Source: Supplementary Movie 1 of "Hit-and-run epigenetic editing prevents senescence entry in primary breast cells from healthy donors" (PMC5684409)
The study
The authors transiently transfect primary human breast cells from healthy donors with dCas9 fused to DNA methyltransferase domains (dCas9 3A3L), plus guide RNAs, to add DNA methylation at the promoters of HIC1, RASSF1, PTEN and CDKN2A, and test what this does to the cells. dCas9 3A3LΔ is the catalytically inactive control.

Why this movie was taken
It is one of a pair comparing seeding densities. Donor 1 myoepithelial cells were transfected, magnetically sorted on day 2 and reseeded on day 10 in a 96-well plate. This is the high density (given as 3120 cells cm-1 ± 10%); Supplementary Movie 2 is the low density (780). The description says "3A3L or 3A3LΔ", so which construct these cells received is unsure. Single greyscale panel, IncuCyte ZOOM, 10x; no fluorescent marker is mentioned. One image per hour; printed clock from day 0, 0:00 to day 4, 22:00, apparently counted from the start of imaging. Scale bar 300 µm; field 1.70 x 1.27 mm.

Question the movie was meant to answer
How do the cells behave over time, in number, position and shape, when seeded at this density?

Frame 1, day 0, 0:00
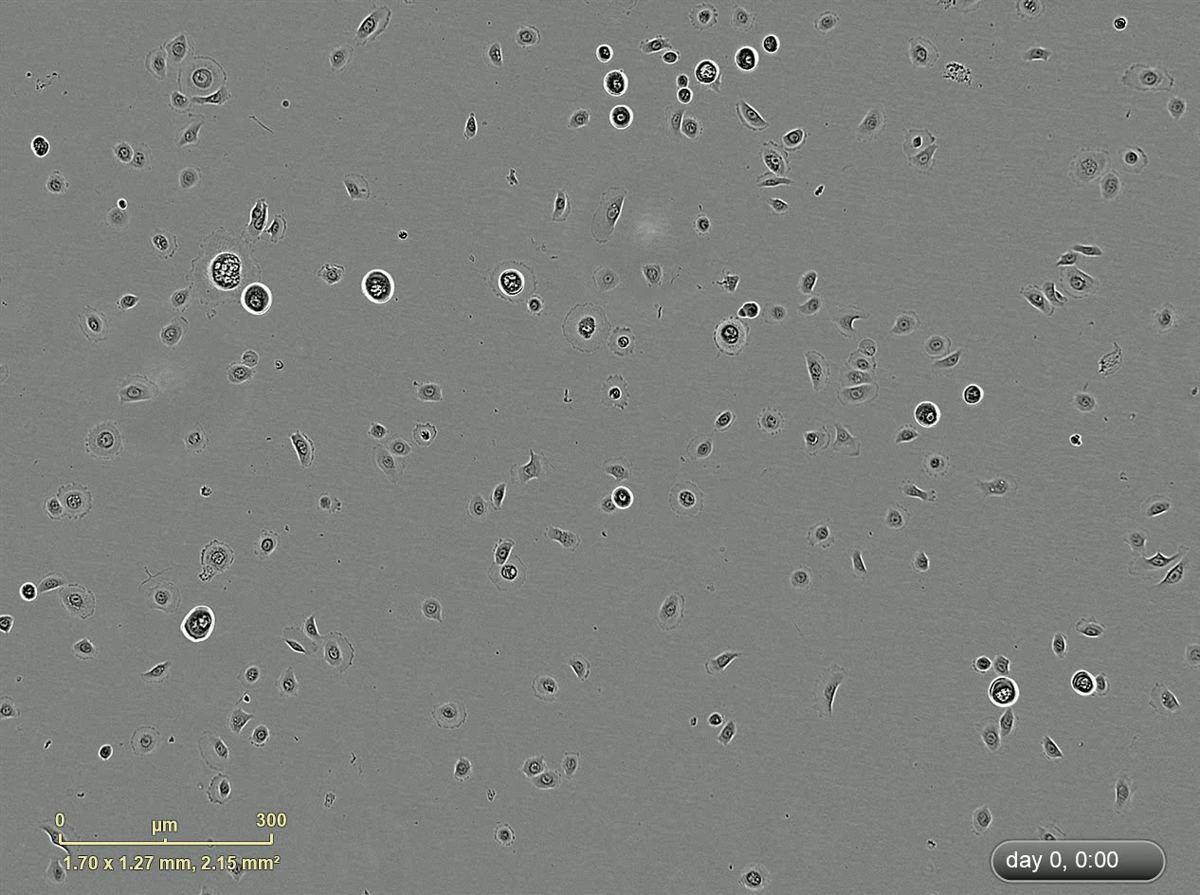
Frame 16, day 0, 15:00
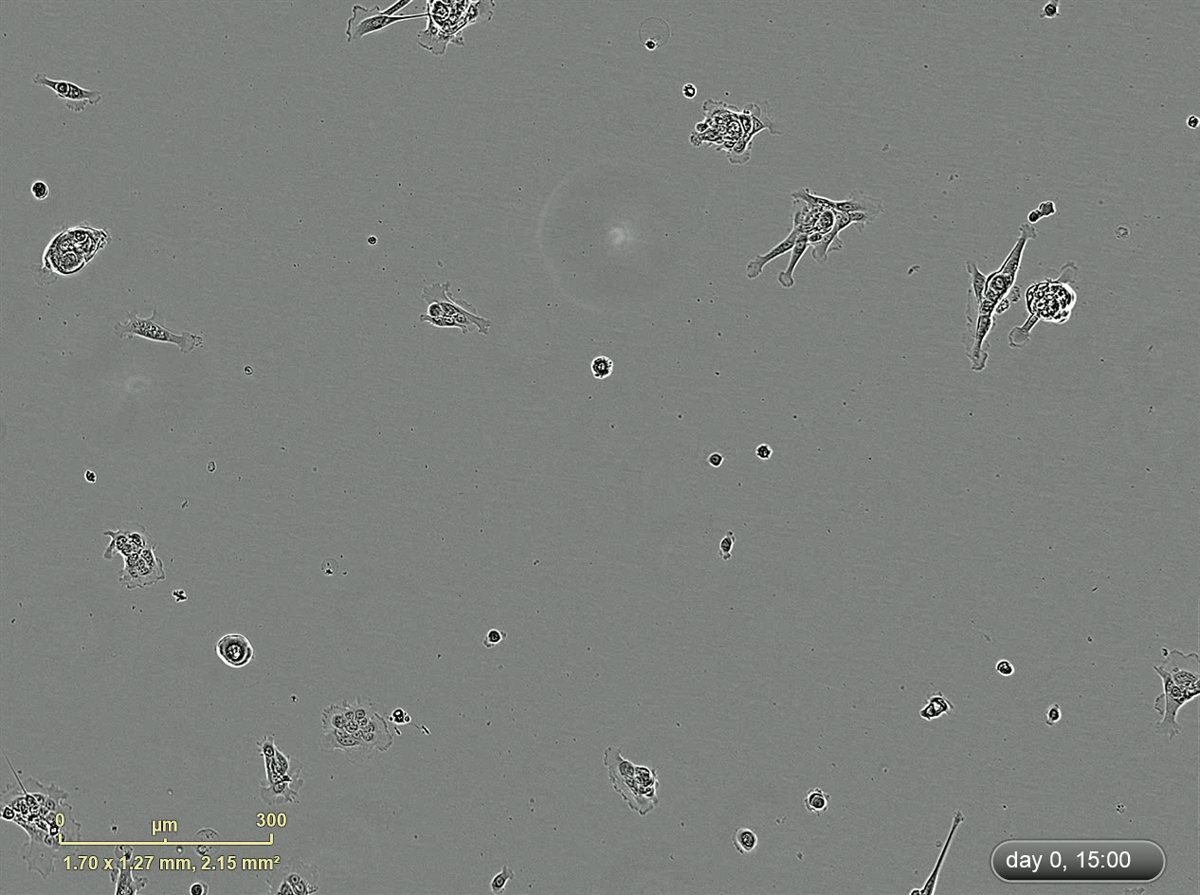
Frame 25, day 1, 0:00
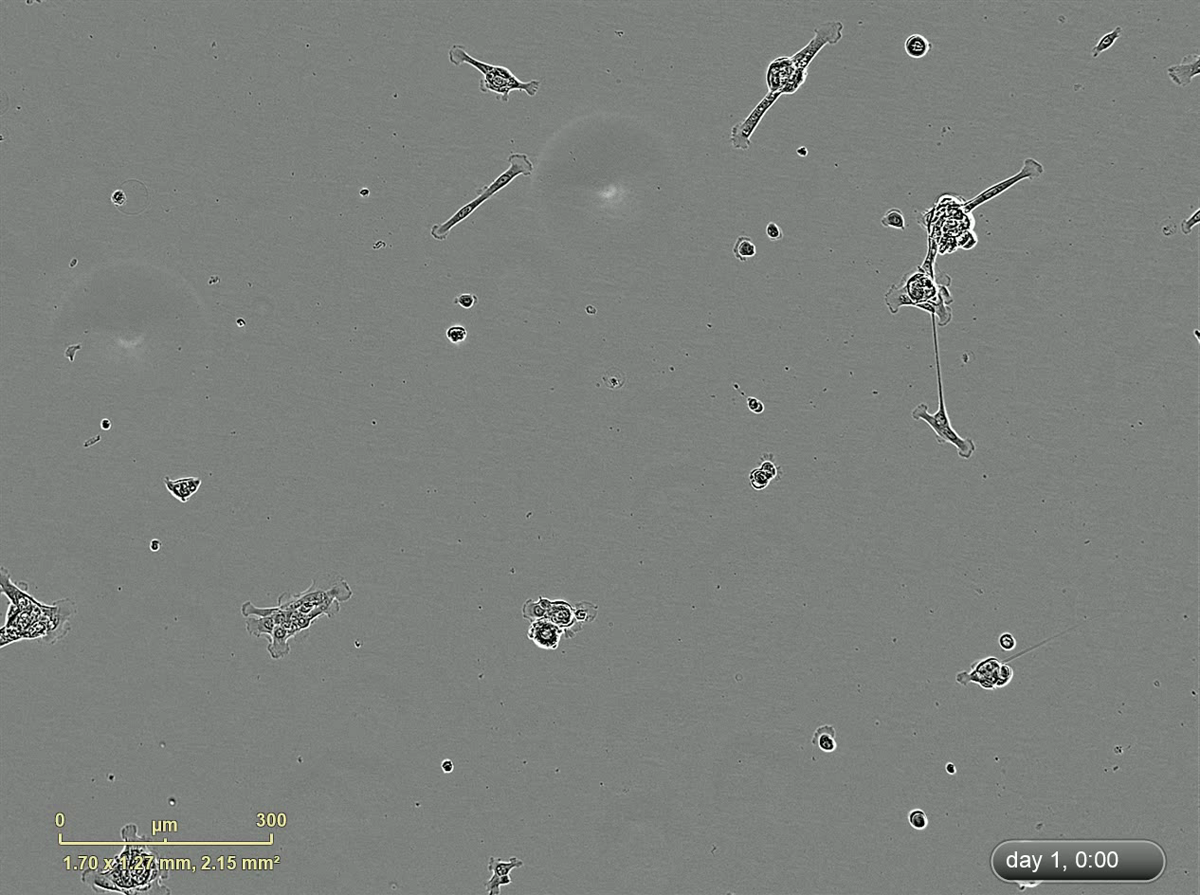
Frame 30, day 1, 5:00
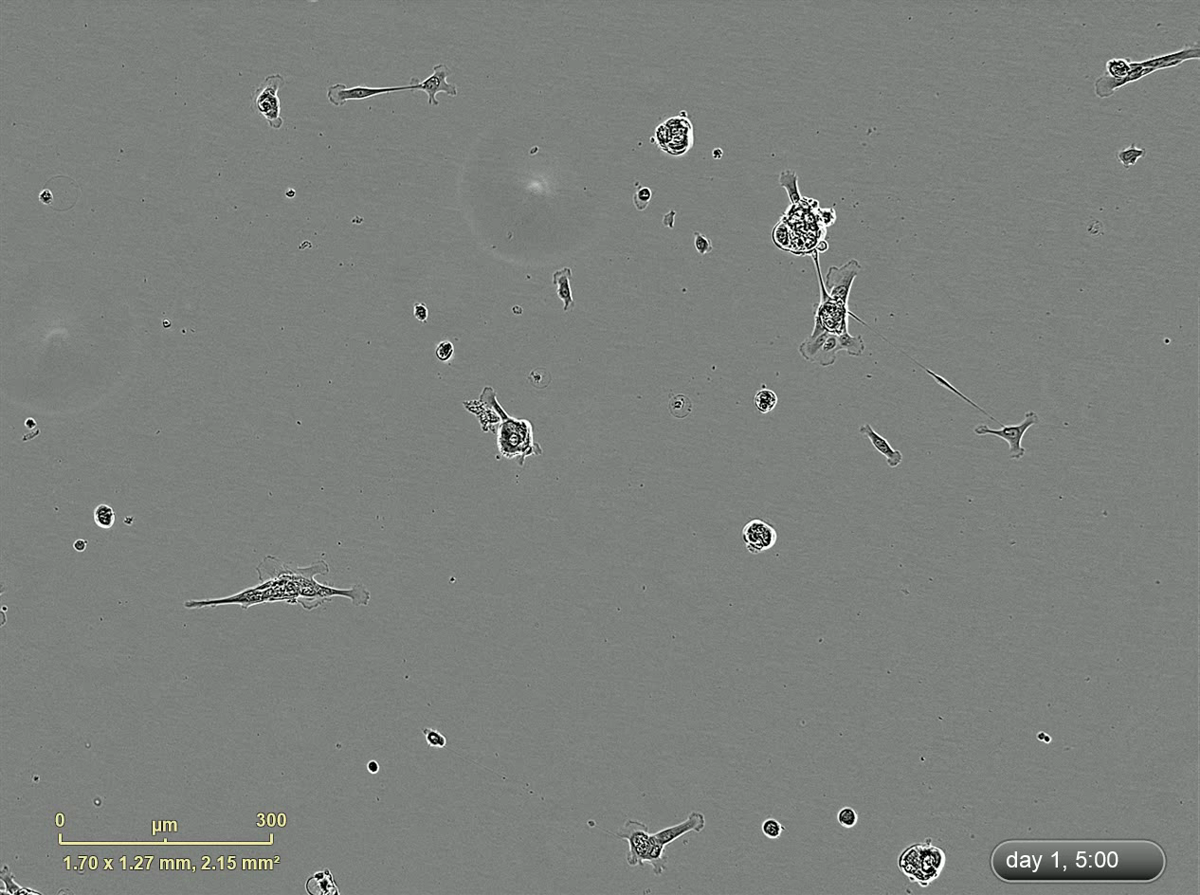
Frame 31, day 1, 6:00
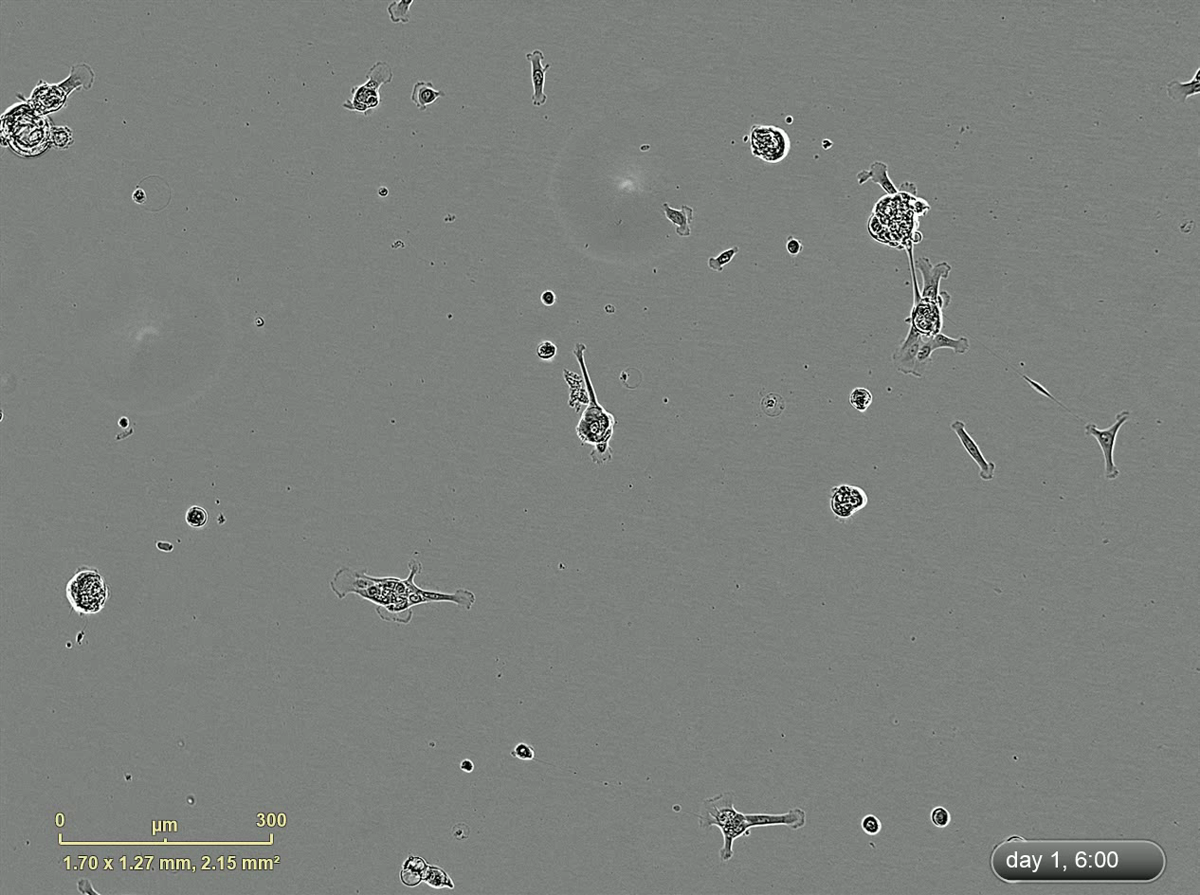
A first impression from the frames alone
Inverse density effect: the denser well collapses without a recognised division while the sparse one reportedly grows. Seen: about 150 mostly attached cells become islands, then floating clumps, with no clear division in about 118 h. The earlier summary reports visible division and growing cover in the sparse partner. Established knowledge: sparse primary epithelial cells often fare worse, so the opposite result is unexpected. Inference: cohesion-driven detachment and then anchorage loss could turn density into a death signal. Alternatives are a bad well, depleted or toxic medium, a different construct, or exchanged labels. Early aggregation on mostly bare plastic makes simple crowding unlikely.

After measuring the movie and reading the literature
Densely seeded breast cells clump and stop growing
In one filmed well, densely seeded breast myoepithelial cells crawled into clumps within hours, rounded up and did not expand, while a sparsely seeded well filled up; the authors already report this and plot it in three wells per density.

No test of cause is available: there is no adhesion block, medium swap, EdU or viability stain. What follows concerns one filmed well per density, donor 1, dCas9 3A3L.

The contrast is real. In the dense well about 165 attached, motile objects cover 9.4% of the field. They meet and fuse within hours: 81 objects at frame 8, 44 at frame 17. Islands then compact and round, with rounded area above 40% in 96 of 96 frames from frame 24 on. I recognised no division in five crops over the first 12 to 31 hours, though later frames were not scored hourly. The sparse well expands from 1.4% to 78% cover, and rounded area never passes 16% in 175 frames.

The authors report exactly this. The text says dense cells "rapidly migrated together forming small clusters and did not proliferate", and Supplementary Figure 6d plots 3 of 3 dense wells failing, 3 of 3 medium wells recovering late and 3 of 3 sparse wells filling. The red boxes put both movies in the active-construct row, which answers the first reader's doubts about labels and construct.

The cause is open. The authors speculate about paracrine inhibition. The first reader's route, cohesion then detachment then death, is only half supported. The order fusion, compaction, rounding is seen. The same edited cells form no colonies in Matrigel, yet proliferate again when rescued, so loss of anchorage can explain arrest but argues against death. Other evidence counts against full detachment: clumps keep attached legs through frame 31, and the paper's day-20 dense image still shows attached clumps. At medium density a spread colony sits beside clumps, so clumping need not end growth.

One comparison adds something. While the sparse well grew through 8-12% cover, the dense well's starting range, rounded area stayed at or below 2.6% in 26 of 26 frames and expansion continued. Its cells did group (0.35-0.54 of area in large objects) but stayed spread. Present cover alone therefore does not trigger the failure in this pair of wells. Seeding history, time on the plate or selection of edited descendants would each explain that, and with one well of each I cannot choose.

The nearest independent work opened, PMC4669778, shows human mammary cells aggregating and dying in imposed suspension, without a density effect.

Verdict: observation confirmed but already published with these movies; mechanism plausible, untested, and narrower than first proposed.

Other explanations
1. Paracrine inhibition (the authors' speculation), ~25%. For: graded dose response; medium wells lag ~7 days and then grow; dense clumps that remain attached still do not grow. Against: clumping starts within ~3 h, and the filmed sparse well continues growing through and above the dense well's cover. Not excluded: a factor from unedited or stressed cells would follow the number seeded. 

2. Different cell composition, ~15%. For: large vacuolated round cells are visible in the dense well at frames 1-12, and late sparse cells may be selected edited descendants. Against: all wells presumably come from one suspension, which is not stated. 

3. Bad column, plate position, or toxic or dried medium, ~8%. Against: 3 of 3 dense wells fail and none is shaded as dried. For: the dense wells are drawn adjacent to each other, and in 6d the third dense well and the third untransfected dense well behave differently from their neighbours. 

4. Different construct or exchanged labels, <2%: red boxes place both movies in the dCas9 3A3L row, and frame-1 densities agree with labels. 

5. Imaging artefact, <1%.

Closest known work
Nearest: PMC5684409 (source, opened) reports the same two wells, the same result, with replicates; it offers paracrine signalling rather than cohesion. Left as new is only the matched-cover comparison between the two movies. 

PMC4669778 (opened, passages): detached hTERT-immortalised human mammary epithelial cells form large aggregates by cell internalisation and die by entosis, cornification and necrosis. Same: human mammary cells without anchorage. Differs: suspension was imposed, no seeding-density effect, other cell type. The source paper's own rescued cells instead stayed dormant. 

PMC3659058 (opened, passages): primary human corneal endothelial cells at four seeding densities; slightly more, non-significant, proliferation at low density but better cultures at high. Differs: no clumping collapse. 

PMC5133759 (abstract only, not opened): seeding density alters the apparent effect of gene silencing in Huh7 and A7r5 cells. 

Searches 23-25 and 27-31 found no other report of density-triggered clumping of primary myoepithelial cells; this covers titles and abstracts only.

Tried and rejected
A local-peak cell counter with neighbour statistics marked debris and was dropped. Its neighbour ratios in the dense well rose from about 0.8 to 1.3-2.1, agreeing in direction, but are not relied on. Phase-correlation shifts in Movie 2 were not used, because correlation was near zero. Rejected: swapped labels and inactive construct (Supp Fig 6d); late dense cover rise as regrowth (rounded clumps drift in). My earlier wording that sparse cells 'do not clump' is withdrawn: they group but stay spread. My earlier use of Matrigel as support for a death route is also withdrawn, since rescued cells regrow.

